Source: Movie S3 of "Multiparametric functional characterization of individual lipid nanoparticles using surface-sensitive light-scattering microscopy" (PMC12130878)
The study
The authors image single mRNA-carrying lipid nanoparticles (LNPs) tethered by biotin-streptavidin to a supported lipid bilayer on a waveguide chip, a simple cell-free mimic of an endosomal membrane. They compare two formulations differing in DSPC and PEG-lipid content.

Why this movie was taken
It shows the high-DSPC LNPs (10 mol-% DSPC, 0.25 mol-% DMPE-PEG) while the surrounding PBS is exchanged from pH 7.4 to pH 6, imitating early endosome acidification. Single greyscale panel; bright spots are surface-bound particles. The channel is not stated for this movie; it is probably label-free scattering, where intensity depends on particle size, refractive index and closeness to the surface (evanescent light). Silica reference particles are used in the study; whether any are present here is not stated. The caption gives 0.5 frames per s (about 2 s apart), although the methods give two per s; playback is sped up 50x. Field of view about 100 µm. No clock or scale bar; the exchange frame is not marked.

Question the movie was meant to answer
Do individual high-DSPC LNPs change when the pH is lowered, and if so how many, when and how?

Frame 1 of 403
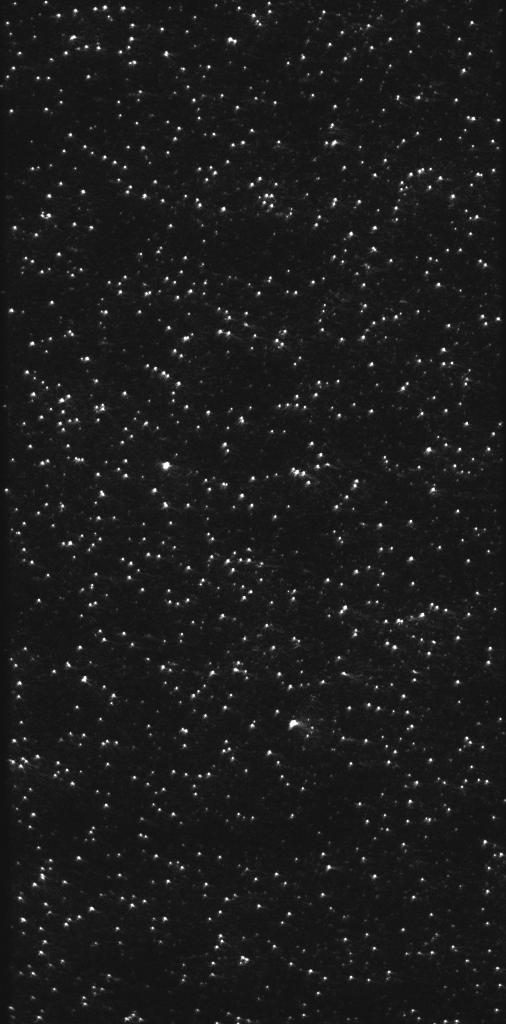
Most bright spots are probably single mRNA-carrying lipid nanoparticles (LNPs), held by biotin-streptavidin on a supported bilayer that stands in for the endosomal membrane. In LNPs of this kind, ionizable lipid packs the mRNA into a dense core, while DSPC and cholesterol are enriched at the surface [PMC8155318]. At pH 7.4 the ionizable lipid is mostly neutral. In a cell, endosomal acidification protonates it, and the positive charge can loosen the core, swell or restructure the particle, and draw it onto anionic membrane lipids, sometimes leading to fusion and mRNA release. The experiment asks whether a DSPC-rich shell, probably stiffer and more stable, lets particles respond when the buffer falls to pH 6. If the signal is scattering, swelling, solvent uptake, lipid loss or closer membrane contact would each alter brightness.

The population is presumably still at pH 7.4. Hundreds of particles sit compact and mostly well separated, so most can be followed individually, and their brightness varies widely, as expected if they differ in size and lipid and RNA content. Not every spot is an LNP: the companion injection movie, taken by scattering, shows this same field, and about a fifth of the spots bright enough to track were already there before LNPs arrived. These include the two very bright objects, one with a diffuse streaked surround. They may be silica references, bilayer defects or surface features, and they serve as a built-in control for changes that have nothing to do with LNPs.

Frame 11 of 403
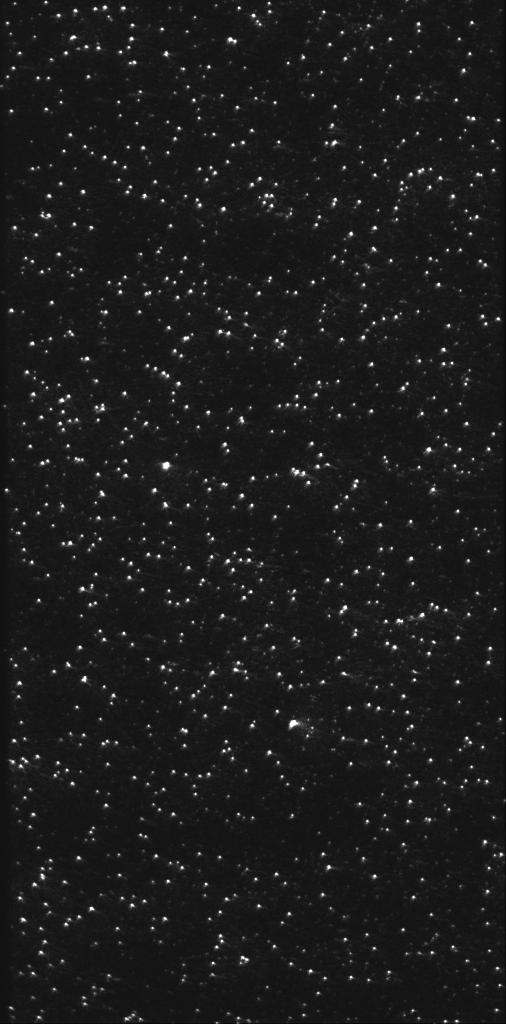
The LNPs hold a steady state, with no sign yet of an acid response. Over these ten frames (about 20 s at the caption's rate, 5 s at the methods' rate), the particles stay in place and keep their relative brightness, and I see no clear loss, arrival or merging beyond small flicker. If the signal is scattering, their size, lipid packing and distance from the bilayer are roughly constant. Either pH 6 buffer has not reached them, or the DSPC-rich particles have not responded; the frames cannot separate these.

The stillness also answers the mobility question left open earlier: on this timescale the particles are essentially immobile. An LNP held by one tether to a lipid in a fluid bilayer would usually wander by micrometres in this time, so each is probably anchored by several biotin-streptavidin links or pinned to the support. That makes later brightness changes traceable to individual particles.

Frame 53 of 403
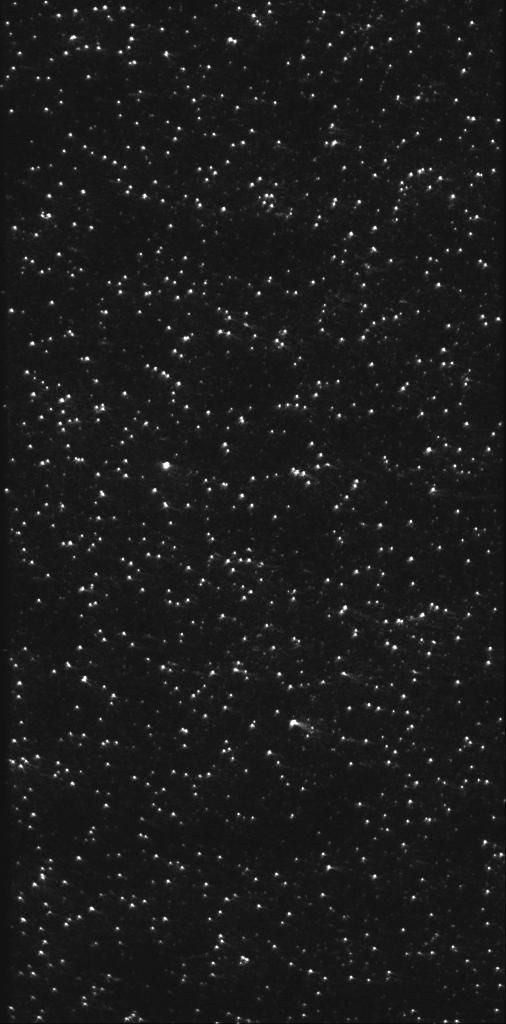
The surface passes from rest into a changing state, probably because the new buffer has arrived. Up to about frame 36 each spot's brightness is steady to 1 to 2%. Around frame 39, spots across the whole field begin to drift apart within a frame or so of each other, some brightening and some dimming. By frame 53 roughly a quarter have changed by more than 5%, though few by more than 10%. Nothing moves, and no LNP disappears or drops abruptly.

This is not clearly an acid response of the LNPs, because spots that were on the surface before LNPs were injected diverge just as much. A change in the liquid's optics, altering how guided light and scattered light interfere, would affect both kinds of spot; a small change in size or water content of the LNPs could be hidden beneath it. The synchronous onset is nonetheless the best available mark of the exchange.

The very bright streaked object, which is not an LNP, changes a little earlier: its diffuse surround narrows into a one-sided streak mostly within frames 22 to 25. Altered interference, perhaps as flow begins, explains this better than lipid or mRNA release.

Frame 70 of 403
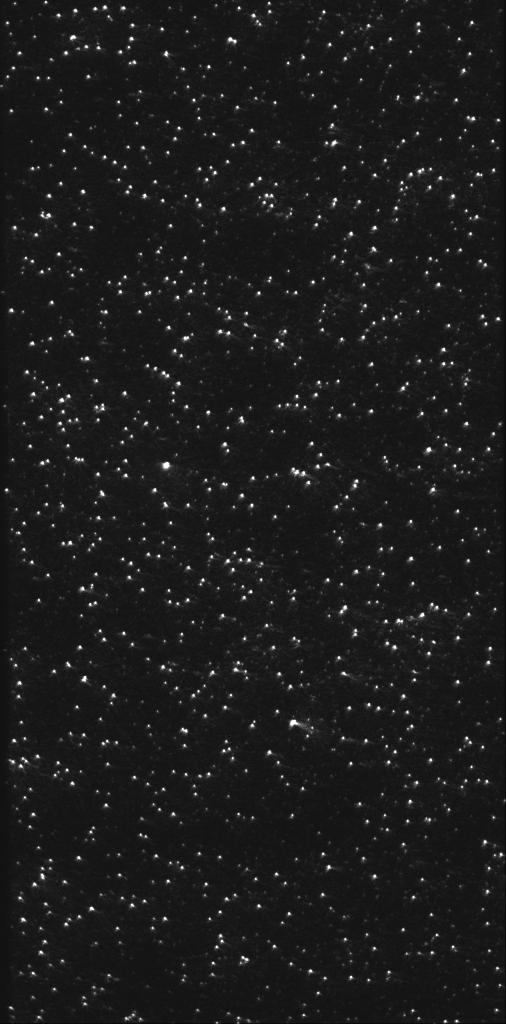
The first LNPs collapse. One bright particle loses nearly all its scattering in a single frame at frame 59, and another loses more than three quarters at frame 63, while their neighbours stay put. This sudden, lasting loss by one particle at a time is what fusion with the bilayer would produce: the dense lipid-RNA body spreads into the membrane or escapes into solution, leaving little to scatter light. Detachment would look similar when nothing remains, but the second particle leaves a faint spot in place, which favours collapse with a residue.

If the field-wide change at about frame 39 marks the new buffer, the first loss follows 20 frames later (about 40 s at the caption's rate, 10 s at the methods' rate). In a fluorescence study of high-DSPC LNPs, essentially none fused within 5 to 10 s of acidification [PMC11363135], so a delay for charged lipid to reach the particle surface is plausible.

The other LNPs keep drifting apart in brightness. A few brighten by a fifth to more than a half, some turning from mottled or elongated spots into compact ones; swelling or closer membrane contact could do this, but so could altered interference with a neighbour.

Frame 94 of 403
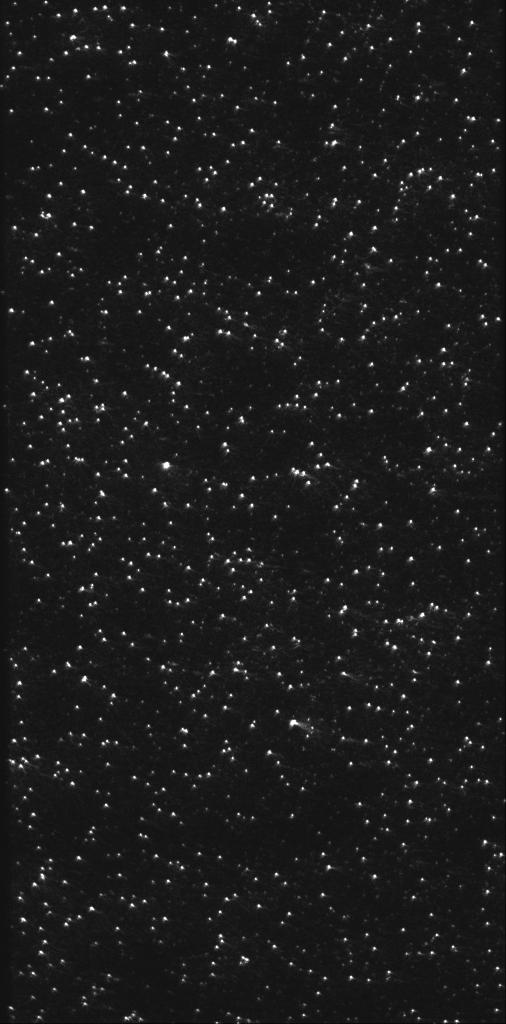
LNP collapse now runs at its fastest so far. Twelve LNPs drop abruptly between frames 71 and 93, each in its own frame and typically within one or two frames, and none recovers. Four lose about 85% or more of their scattering (frames 78, 84, 89 and 93), one loses about two thirds, and the other seven lose about a quarter to a half. Their neighbours are unaffected, so the trigger acts on each particle separately, as expected if each crosses its own barrier to fusion.

A near-total loss fits full fusion or detachment. A partial loss fits a particle that collapses but leaves lipid and RNA at the site, or one member of an unresolved pair fusing; the brightest spots are saturated, so some partial losses may be underestimated. In fluorescently labelled LNPs, about 30% of the mRNA signal stayed at or near the docking site after fusion [PMC11363135], which makes a residue plausible, but scattering does not report mRNA here.

Several particles brighten by 5 to 20% or dim gently before dropping, perhaps swelling or settling onto the bilayer first, although the unrelated brightness drift could also explain it. Most LNPs remain anchored and close to their former brightness.

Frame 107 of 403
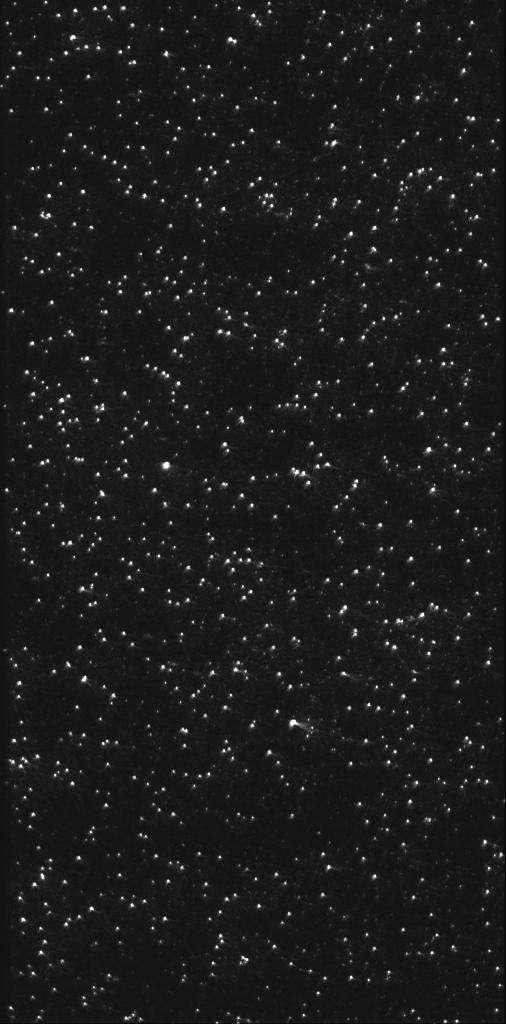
LNPs keep collapsing one by one. Four drop abruptly in these 13 frames (about 26 s at the caption's rate, 6 s at the methods' rate), at frames 98, 101, 102 and 105. The last loses more than two thirds of its scattering and leaves a dim spot exactly where it sat; the others lose about a third. A residue that stays in place argues against simple detachment of a single particle, and is better explained by partial fusion, by lipid-RNA material left at the site, or by one of two touching particles being lost.

The slower drift of brightness across the other LNPs has nearly stopped, so the optical adjustment that began around frame 39 is almost complete while collapses continue. The two processes are therefore probably distinct: the first is shared with spots that are not LNPs, whereas the abrupt losses are confined to LNPs.

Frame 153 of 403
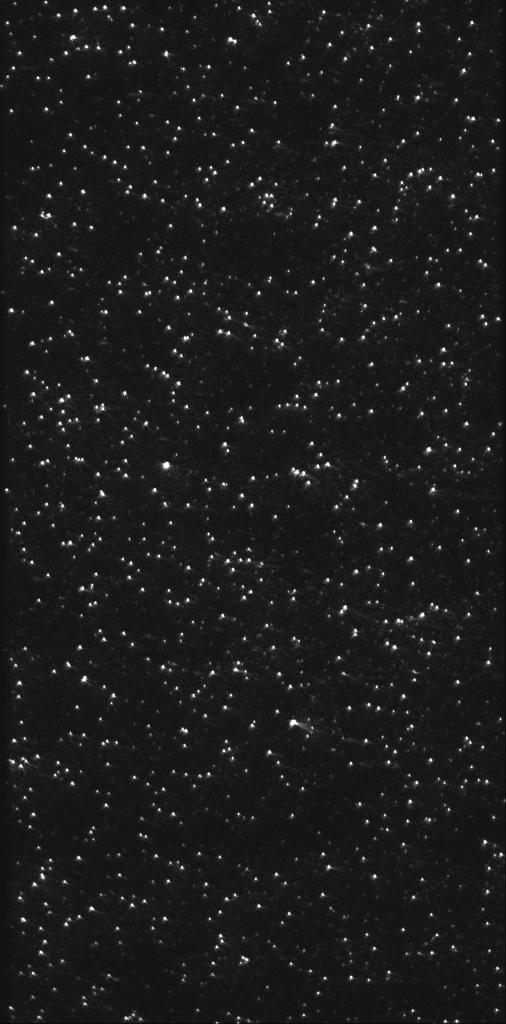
The collapse of LNPs slows. Over 46 frames (about 92 s at the caption's rate, 23 s at the methods' rate), four more bright LNPs drop abruptly, near frames 114, 123, 139 and 145, each losing about a fifth to a half of its scattering and none vanishing. The most easily destabilised particles have probably gone first, leaving a population with higher barriers; a DSPC-rich, tightly packed shell could supply such a barrier. All other tracked LNPs stay anchored, and their median brightness is steady.

One bright, tailed object fades gradually instead, losing about a third of its signal by the end of the interval. It was on the surface before LNPs were injected, so its slow loss is not LNP fusion and is a useful contrast with the one-frame collapses.

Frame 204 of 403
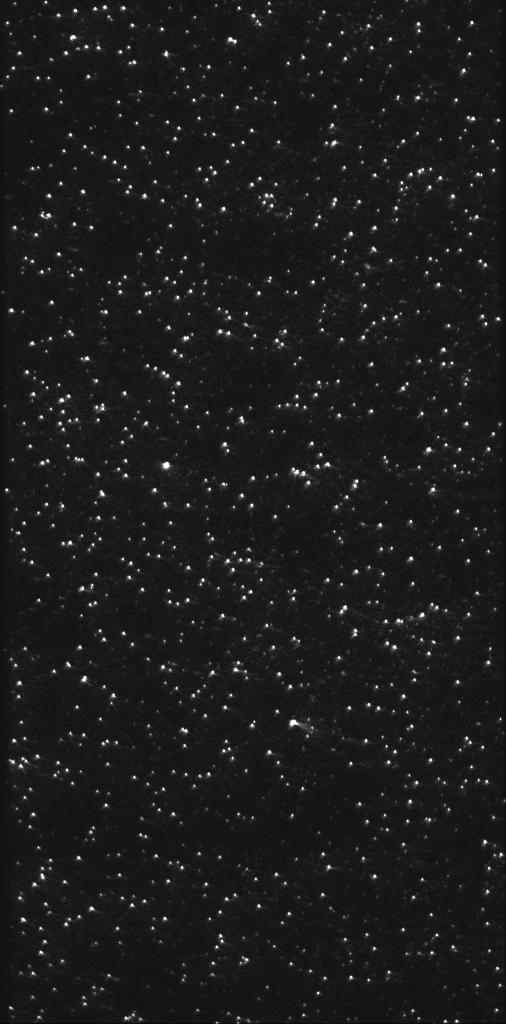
LNP collapse is nearly over. Only two LNPs drop abruptly, near frames 199 and 201, losing about a quarter and about two fifths of their scattering, in 51 frames (about 102 s at the caption's rate, 25 s at the methods' rate). The remaining LNPs hold their positions, and their median brightness matches its starting value, so there is no general loss of lipid or swelling large enough to show. Subtle swelling with water uptake could still go unnoticed, because a larger size and a lower refractive index pull scattering in opposite directions.

Two objects that were present before LNP injection fade smoothly over tens of frames: the tailed one now falls to about a third of its starting signal and another to about 60%. Spots of this kind have also dimmed by about 6% on average since the start while LNPs have not. Their slow dissolution, detachment or changing optical coupling should not be counted as LNP responses.

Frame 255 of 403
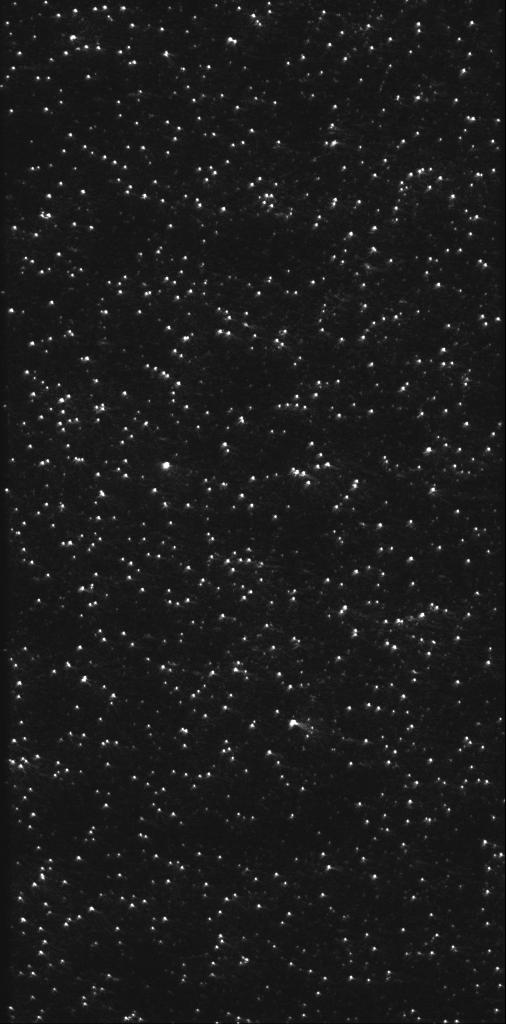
The surviving LNPs settle into a stable state: over another 51 frames (about 102 s at the caption's rate, 25 s at the methods' rate) I find no further abrupt loss among those bright enough to track, and their median brightness does not change. The spots left where particles collapsed also persist, so any material remaining there is not dissolving quickly.

In MC3-based LNPs of low and high DSPC content, dye binding has its midpoint near pH 6.6, with about 80% of accessible ionizable lipid charged at pH 6.0 [PMC11363135]. If these particles are similar and the buffer is in place, most survivors are probably charged yet have not fused. Charge is then necessary but not sufficient; the slower steps are probably rearrangement of the DSPC-rich shell and core, and making close contact with the bilayer.

The two fading objects that are not LNPs continue down to about 10 to 15% of their starting signal.

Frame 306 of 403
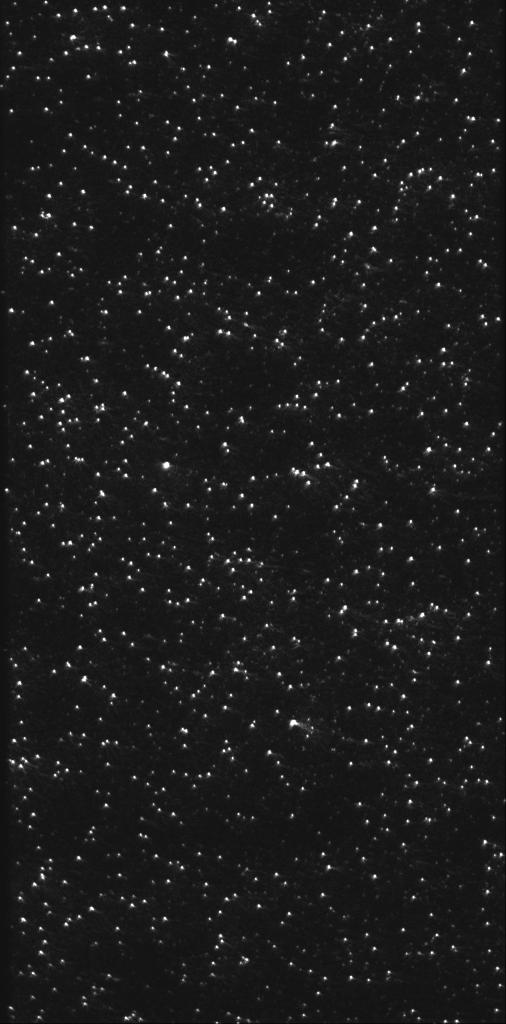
The surviving LNPs stay anchored and stable over another 51 frames (about 102 s at the caption's rate, 25 s at the methods' rate), with no further abrupt loss among the trackable ones. Their shared dimming is only about 1%, too small to separate from a change in illumination. A couple of faint spots that were on the surface before LNP injection do fade late in the interval, which again is not an LNP event.

Three quarters of the movie has now passed. Abrupt collapse has struck about two dozen LNPs, and none since about frame 201, so the response was an early burst from a small subset rather than a steady leak from the whole population. This points to lasting differences between particles, in size, shell packing or contact with the bilayer, rather than one common barrier that all would eventually cross. Partial outcomes remain possible in the survivors: slight flattening, lipid exchange with the bilayer or a little water uptake could leave scattering almost unchanged.

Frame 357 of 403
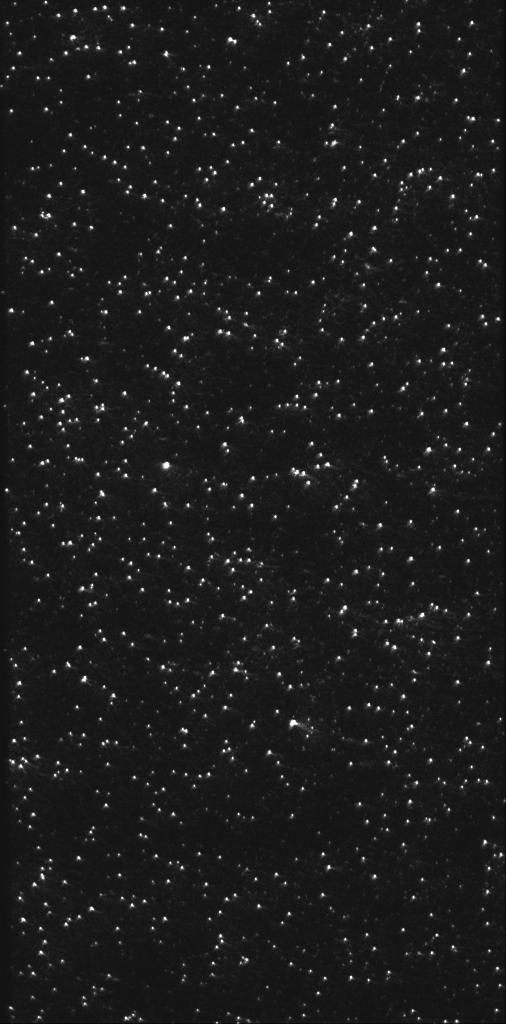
The surviving LNPs stay anchored and visibly unchanged over another 51 frames (about 102 s at the caption's rate, 25 s at the methods' rate). Particles in chains and tight groups keep their places and brightness ranking, with no further lasting loss, merging or stepwise dimming beyond flicker.

Firm attachment limits what this stillness means. Several biotin-streptavidin links would hold a particle in place whether or not its ionizable lipid is charged, so lack of movement says little about pH; unchanged brightness is the more useful evidence against disassembly or full fusion. Probable barriers in the survivors include a tightly packed DSPC-rich shell, PEG-lipid and the linkers holding the two membranes apart, and a bilayer with too little anionic lipid to attract the protonated particle. In a fluorescence study of two closely related formulations, the high-DSPC LNPs carried less PEG-lipid yet fused less, which points to DSPC more than PEG [PMC11363135]. This movie alone cannot tell the barriers apart, and the composition of its bilayer is not given.

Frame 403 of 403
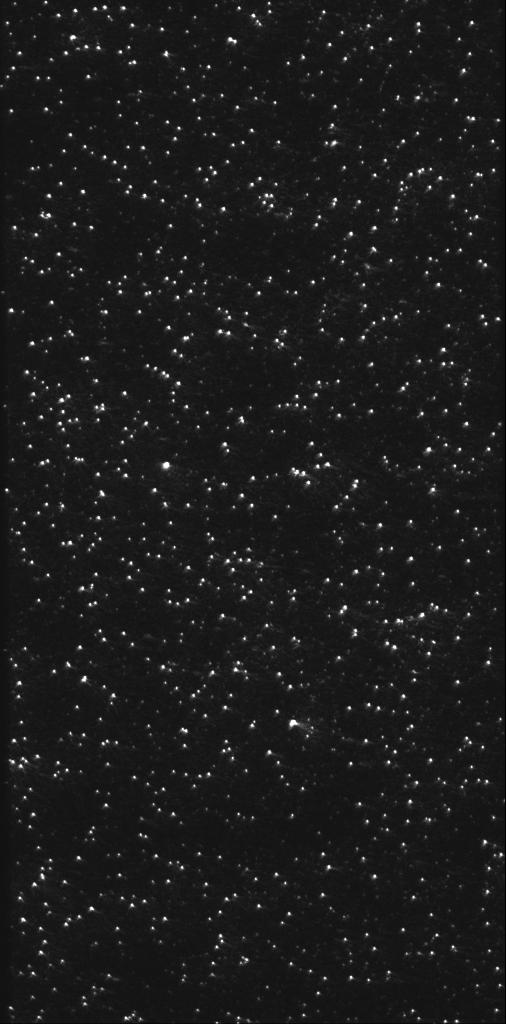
The surviving LNPs finish the movie anchored and visibly intact: over the last 46 frames (about 92 s at the caption's rate, 23 s at the methods' rate), they keep their places and brightness, with no lasting loss, merging or stepwise dimming beyond flicker. Over the whole movie about 94% of trackable LNPs end within 20% of their starting brightness, and about 4% collapsed abruptly, all between frames 59 and 201.

If the field-wide change near frame 39 marks the exchange, the particles have been at or approaching pH 6 for about 12 min (3 min at the methods' rate). A small subset lost much of its lipid-RNA body early, probably by fusing with the bilayer, while most DSPC-rich particles probably took up protons without dismantling. Small swelling, water uptake or lipid exchange remain possible in these.

In cells, later endosomes are more acidic, reaching roughly pH 5, so stability at pH 6 would not exclude later release. In the companion movie of low-DSPC particles, abrupt losses are several times more common (about 17% of spots), so the stability here is probably linked to formulation. DSPC and PEG-lipid both differ between the two, so this comparison alone cannot credit DSPC.

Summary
Each LNP probably holds mRNA and ionizable lipid in a dense core, with DSPC and cholesterol enriched at its surface. Biotin-streptavidin holds it on a bilayer standing in for an early endosomal membrane. Lowering pH should protonate the ionizable lipid, which can loosen the core, swell the particle or drive fusion.

The companion injection movie shows the same field and separates the spots: of about 850 bright enough to track, about 645 arrived with the LNPs and about 180 were there before. All were steady and immobile until about frame 36. Around frame 39 (78 s at the caption's rate, 20 s at the methods' rate) spots across the field began to brighten or dim together in time, mostly by less than 10%. LNPs and pre-existing spots did this alike, so it probably reflects the liquid's optics and marks the buffer exchange. Then 24 LNPs (about 4%) lost scattering abruptly, one by one, from frame 59 to 201, most of them between frames 71 and 105. After that the LNPs were stable to frame 403. Two bright objects that faded smoothly over tens of frames, between about frames 110 and 300, were present before injection and are not LNPs.

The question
Yes, a small subset responds. How many: 24 of about 645 trackable LNPs dropped abruptly by about a fifth or more. When: two by frame 70, twelve in frames 71 to 94, four by frame 107, four by frame 153, two by frame 204 and none later. The first came 20 frames after the presumed exchange (40 s or 10 s). How: the loss took one or two frames, was permanent and left neighbours unchanged. Five LNPs lost about 85% or more of their signal, three lost about two thirds to three quarters, and sixteen lost about a fifth to a half. About 94% of LNPs ended within 20% of their starting brightness.

The abrupt losses probably report fusion and collapse onto the bilayer. Residues left in place argue against simple detachment in many cases, but scattering shows neither lipid mixing nor mRNA release, and some partial losses may be one member of an unresolved pair. The same measurement finds abrupt loss in about 17% of spots in the low-DSPC movie, against about 3% of all spots here. A fluorescence study of closely related formulations found about 55% and 17% fusion at pH 6 [PMC11363135]; the direction agrees, though the counts are not directly comparable. DSPC and PEG-lipid both differ between formulations. The exchange frame is inferred, and the frame rate is uncertain by a factor of four.

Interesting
1. Collapse is an early burst from a few particles, then stops. The responders were not clearly brighter or dimmer than the rest at the start, so brightness alone does not predict fusion. I am confident of the burst, less of its cause: shell packing, ionizable-lipid exposure or number of contacts with the bilayer could differ. Lowering pH stepwise while recording labelled lipid and mRNA would show whether survivors have a lower threshold pH or cannot fuse.

2. Many losses are partial and leave a stable spot. This could be lipid-RNA residue, hemifusion-like transfer or one of two touching particles fusing. My confidence in any one is low. Unsaturated scattering combined with mRNA fluorescence on the same particles would separate them.

3. A few LNPs brightened by about 40% to twofold between roughly frames 53 and 150, some becoming more compact spots. Swelling or closer contact is possible; acidified LNPs of another kind take up water and expand [PMC9878718]. Interference with close neighbours is at least as likely, because spots that are not LNPs also changed. A pH 7.4-to-7.4 exchange, silica references and a return to pH 7.4 would decide.

